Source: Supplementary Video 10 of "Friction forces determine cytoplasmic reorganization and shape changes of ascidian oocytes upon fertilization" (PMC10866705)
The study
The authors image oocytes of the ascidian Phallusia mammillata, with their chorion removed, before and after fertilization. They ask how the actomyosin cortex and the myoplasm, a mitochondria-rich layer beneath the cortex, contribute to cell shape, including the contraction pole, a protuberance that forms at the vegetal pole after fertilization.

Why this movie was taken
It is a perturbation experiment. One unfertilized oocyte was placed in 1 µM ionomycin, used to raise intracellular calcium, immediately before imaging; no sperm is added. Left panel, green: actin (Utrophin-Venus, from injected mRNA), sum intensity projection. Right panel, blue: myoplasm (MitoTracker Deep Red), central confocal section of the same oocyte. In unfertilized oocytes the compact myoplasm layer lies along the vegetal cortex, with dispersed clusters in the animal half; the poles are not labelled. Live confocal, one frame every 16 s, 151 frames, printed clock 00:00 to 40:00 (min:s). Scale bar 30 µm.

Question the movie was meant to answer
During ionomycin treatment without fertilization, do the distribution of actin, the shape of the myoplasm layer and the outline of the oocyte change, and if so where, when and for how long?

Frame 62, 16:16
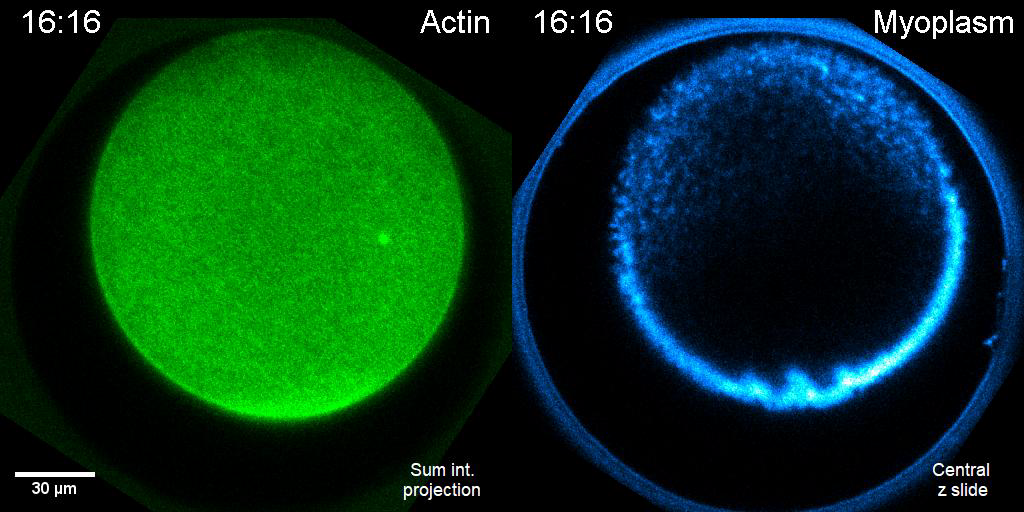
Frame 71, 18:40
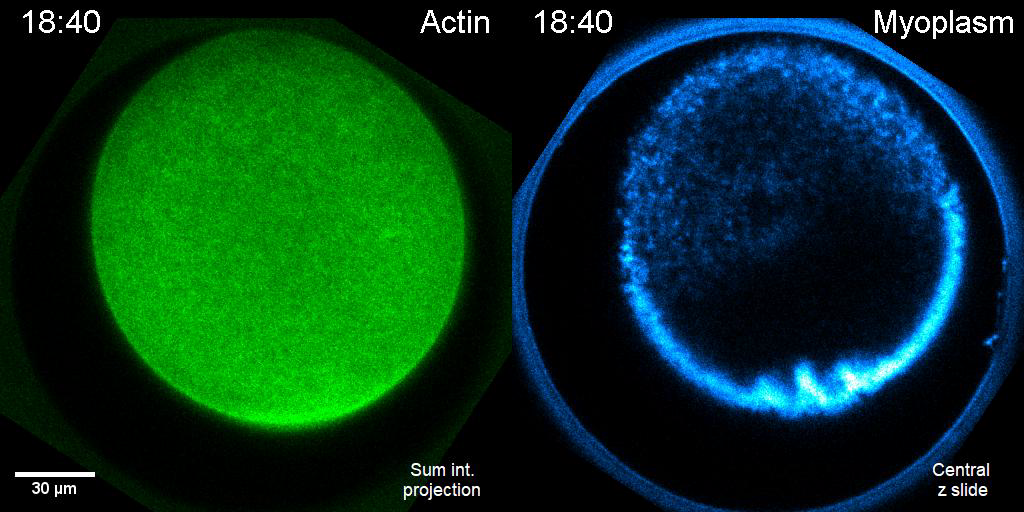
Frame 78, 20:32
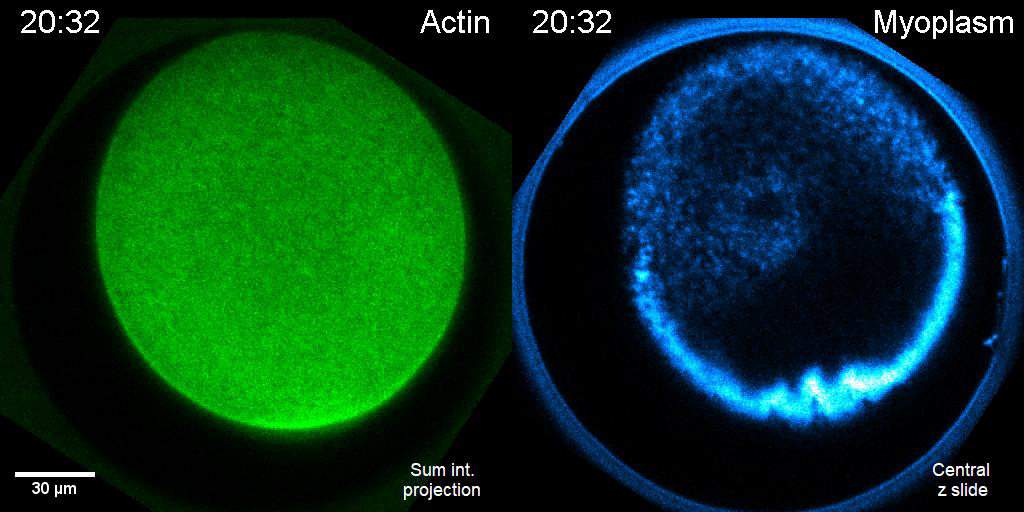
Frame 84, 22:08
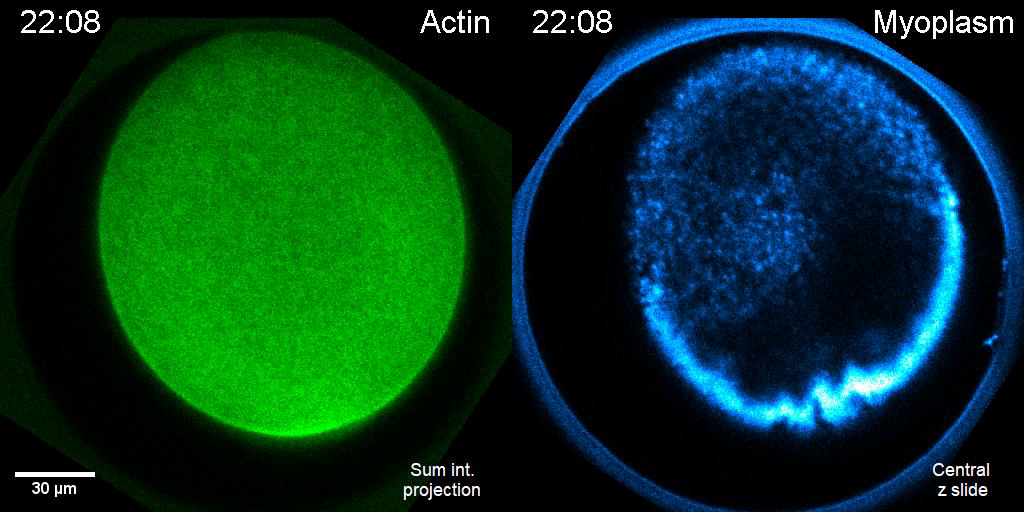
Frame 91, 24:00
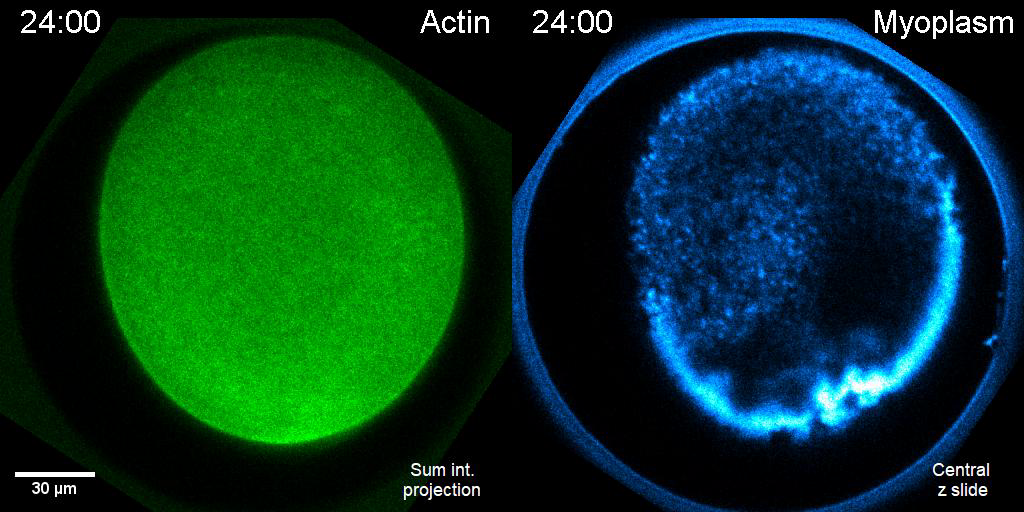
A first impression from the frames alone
The largest shape change comes long after the actin cap is strongest, suggesting a second contractile phase. Seen: the cap is clearest at about 05:36-10:56, while the outline is almost round. The oocyte lengthens mainly after 16:16, is about 13% longer than wide near 25:36, and is pear-shaped at 27:12-28:32, when the vegetal actin signal is only a weak patch. Inference: cap brightness does not predict deformation. A later, separate contraction, or softening of the rest of the cortex, may drive the outline. Alternatives: the folded myoplasm gradually couples to the cortex, the summed projection hides a thin strong cap, or roll changes the apparent cap.

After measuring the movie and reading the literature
Egg stretches long after its actin cap peaks
In one unfertilized sea-squirt egg given a calcium-raising drug, the actin cap at its bottom was brightest at about 11 minutes but the egg was most stretched at about 25 minutes, with a weaker cap still present; fertilized eggs also reach their fullest actin cap before their largest stretch, so this does not by itself show a second contraction.

What would decide this could not be tested: no movie carries myosin, tension or a meiotic marker under ionomycin, and there is one ionomycin movie. Claims below concern 1 of 1 oocyte.

Raising calcium in an unfertilized ascidian oocyte makes it build an actin cap at the vegetal pole and, much later, stretch along its animal-vegetal axis. The first reader asked whether the gap means a second contraction.

The gap is seen. The oocyte is nearly round (AR 1.02-1.03) when the cap is brightest, at about 11 min; it lengthens from about 16 min to AR 1.126 at 25:20, is most pear-shaped near 29 min and round by 32 min. AR noise is about 0.002, and estimated volume changes only by a few per cent. Saturation would hide, not create, the early maximum.

The fading of the cap is overstated. Corrected for optical path, 70-80% of its excess (45-60% uncorrected) persists from 14 to 26 min, then falls to baseline as the oocyte rounds. 'Weak patch' fits 27-28 min, when AR is already falling.

The order is not special to ionomycin. In the paper's fertilized averages vegetal actin peaks near 3-4 min and AR near 9 min. In the fertilized movies, AR clearly rises late in 2 of 3; in the third only the protrusion lags. The authors argue that cortical flow starts the process, folded myoplasm then shapes the pole, and ionomycin delays relaxation. My preferred reading, a slowed and imperfect version of this sequence, stands at about 55% and is inference.

Several measurements go against it. The early control elongation is missing. Lengthening precedes the pear, the reverse of Videos 3 and 4. In those movies the late stretch occurs with the cap near its lowest, not persisting. The paper's mean ionomycin actin peaks earlier, at about 6-7 min, and another ionomycin oocyte is deformed by 3-13 min, so the 25-min timing may be particular to this cell.

An actin arch and a notch near the animal pole at about 28 min suggest, without proving, meiotic exit. Starfish oocytes deform in a contraction wave then, but I found no clean band, and these features follow the peak stretch. A distinct second episode is therefore possible, not shown.

The nearest known paper is the source itself: Fig. 6e appears to picture this elongation without discussing it in the passages I read. What is new is the time course in one oocyte: a modest addition. AR with myosin and spindle stage in the other ionomycin oocytes would settle it.

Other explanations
1. Separate contraction linked to meiotic exit, as in starfish: about 25%. For: arched actin feature and a mitochondria-free notch near the animal pole at about 28:00; animal side flattest at about frame 110; controls too show a late AR maximum with a low cap in 2 of 3. Against: these features follow the AR peak; no clean travelling band (lateral flattening frames 106-112, animal 110). Untested: no spindle or myosin marker; whether the notch is a polar body is not shown.
2. Softening of the remaining cortex under sustained calcium: about 10%. For: the paper's calcium plateaus by about 15 min (n=5). Untested, and could act together with the best explanation.
3. Roll, confinement or projection geometry: about 5%. Against: AR returns to about 1.0, vegetal myoplasm stays at the bottom, volume nearly constant. For: the long axis tilts by about 25 degrees, so local cap values may be affected.
4. Bleaching or display scaling: not sufficient alone; saturation would hide the early maximum.
Remaining about 5%: none of these.

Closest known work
PMC10866705 (source; opened, passages and figures) is the nearest. Same: actin peak before the largest AR, in fertilized oocytes, and this ionomycin oocyte apparently pictured. Left as new: only the measured time course of elongation against cap in 1 ionomycin oocyte, and that a cap remnant persists during it.
PMC5636809 (opened, passages): starfish surface contraction wave; flattening begins at the vegetal pole and reaches the animal pole with polar-body formation. Differs: species, and no clean band here.
PMC7760350 (opened, passages): Phallusia eggs arrest in metaphase of meiosis I and emit both polar bodies within half an hour of fertilization; timing context only.
PMC8884010 (opened, passages): ascidian actin phase done within 5 min, microtubule phase at 30-45 min; neither matches this elongation.
PMC3377674 (not opened; abstract opening only): ionomycin on starfish oocytes.
Classical ascidian activation papers did not come up in the open collection, so absence from print is not established.

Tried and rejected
Rejected: cap gone before elongation (corrected density and vegetal share plateau); pure tilt or volume artefact; a clean vegetal-to-animal curvature wave. Narrowed on rechecking: Video 7 does not show a clear late AR maximum, so the fertilized count is 2 of 3, not 3 of 3; and in Videos 3 and 4 the late stretch occurs with a low cap, which counts against reading this oocyte as a simple slow copy. Segmentation is unreliable in Video 4 frames 13-16, and Videos 3 and 4 contain held frames around 40-49, so only broad timings are used. Six literature searches found no report of this elongation beyond the source paper.

